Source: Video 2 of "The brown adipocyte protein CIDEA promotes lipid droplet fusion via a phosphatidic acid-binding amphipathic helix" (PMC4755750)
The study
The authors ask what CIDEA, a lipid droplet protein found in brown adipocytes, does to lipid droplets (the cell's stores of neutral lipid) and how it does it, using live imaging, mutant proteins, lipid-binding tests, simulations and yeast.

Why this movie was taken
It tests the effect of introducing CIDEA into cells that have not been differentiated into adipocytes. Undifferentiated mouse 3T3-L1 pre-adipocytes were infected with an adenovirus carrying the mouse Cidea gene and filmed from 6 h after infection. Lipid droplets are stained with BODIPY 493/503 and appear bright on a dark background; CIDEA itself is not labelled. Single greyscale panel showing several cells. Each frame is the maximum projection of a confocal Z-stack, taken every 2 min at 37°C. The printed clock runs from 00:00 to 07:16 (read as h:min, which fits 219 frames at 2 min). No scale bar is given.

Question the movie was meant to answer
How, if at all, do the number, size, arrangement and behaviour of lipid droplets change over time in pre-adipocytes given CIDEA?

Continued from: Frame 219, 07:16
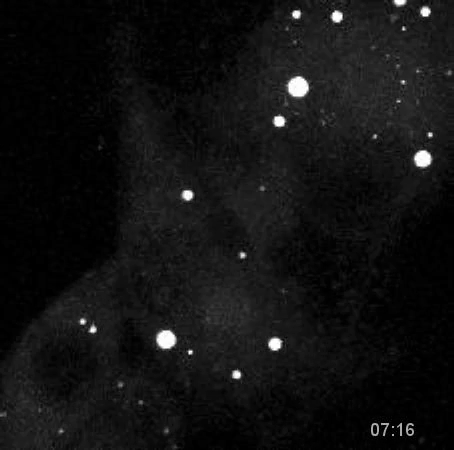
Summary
Undifferentiated 3T3-L1 cells given Cidea consolidate their neutral lipid from many tiny droplets into a few large ones. At 00:00, 6 h after infection, droplets are dispersed through the cytoplasm. They move, meet and part, with little change in number by 00:40; around the upper cell, about 200 detectable droplets then fall to about 100 by 01:46 and about 30 by 04:42. By 01:30 the upper cell holds lasting clumps along its left margin, with a second collecting site below its nucleus by 02:22. Attached droplets tumble as units without rounding up, so contact outlasts merging by many minutes. Single round droplets then emerge: below the nucleus, where the smaller lobe shrinks from 02:54 and is gone by 03:12, and on the left margin, where one partner empties between about 05:15 and 06:45 and the droplet then stays round.

In that last pair, the smaller droplet shrinks while the combined volume stays roughly constant. Droplets without a large partner, below the nucleus and in the upper-right cell, keep nearly the same size for hours, so growth follows contact rather than a general gain of lipid. Work on the related protein Cidec suggests the mechanism: it gathers at droplet contacts and lets pressure push lipid from the smaller droplet into the larger (PMC9989828). Clustering before enlargement is also known for Cidec, also called FSP27 (PMC3237475). Transport probably supplies the encounters. Cells differ in pace; the lower-middle cell kept many tiny droplets beyond 05:30.

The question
In the followed upper cell, droplets become fewer and larger, passing from dispersed points (00:00) to lobed clusters (02:22), attached pairs and round droplets (03:54), an unequal pair (05:40) and finally a few large round droplets (07:16). They remain mobile, and many early contacts are reversible. The movie answers how droplets change clearly for this cell, but less so elsewhere, because cells and droplets enter and leave view. It answers whether CIDEA causes this only partly: no control-infected cells are shown and CIDEA is unlabelled. One partner's loss over about 90 minutes, with combined volume roughly conserved, favours lipid transfer over rapid coalescence. Tumbling and movement during the Z-stack produce brief false lobes, so single frames cannot show a merger.

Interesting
1. Droplet contacts seem to mature. Early ones often failed (02:04, 02:24), while later ones survived tumbling, although an upper-right pair separated at 05:58 and rejoined. CIDEA may need to accumulate at a contact before it withstands transport forces. Moderately sure of the pattern, unsure of the cause. Test: image functional fluorescent CIDEA with droplets, relate its contact level to detachment, and depolymerise microtubules.

2. Near-equal partners may stall. The left-margin pair kept similar lobes from about 04:00 to 04:42. The larger then grew, probably by capturing neighbours, while the smaller kept its size until about 05:14; only afterwards did the smaller empty. Small pressure differences could slow net transfer until symmetry breaks. Tentative: in cells with Cidec, the donor's size mattered for how transfer accelerated, but the size ratio did not (PMC9989828). Test: measure both volumes in fast 3D and compare transfer rate with size ratio.

3. The lower-middle cell lagged. It may have received less virus, expressed CIDEA later, or differed in droplet transport or lipid composition. Sure of the difference while visible, unsure of the reason. Test: co-express a fluorescent reporter with CIDEA and relate its onset to clustering in each cell.

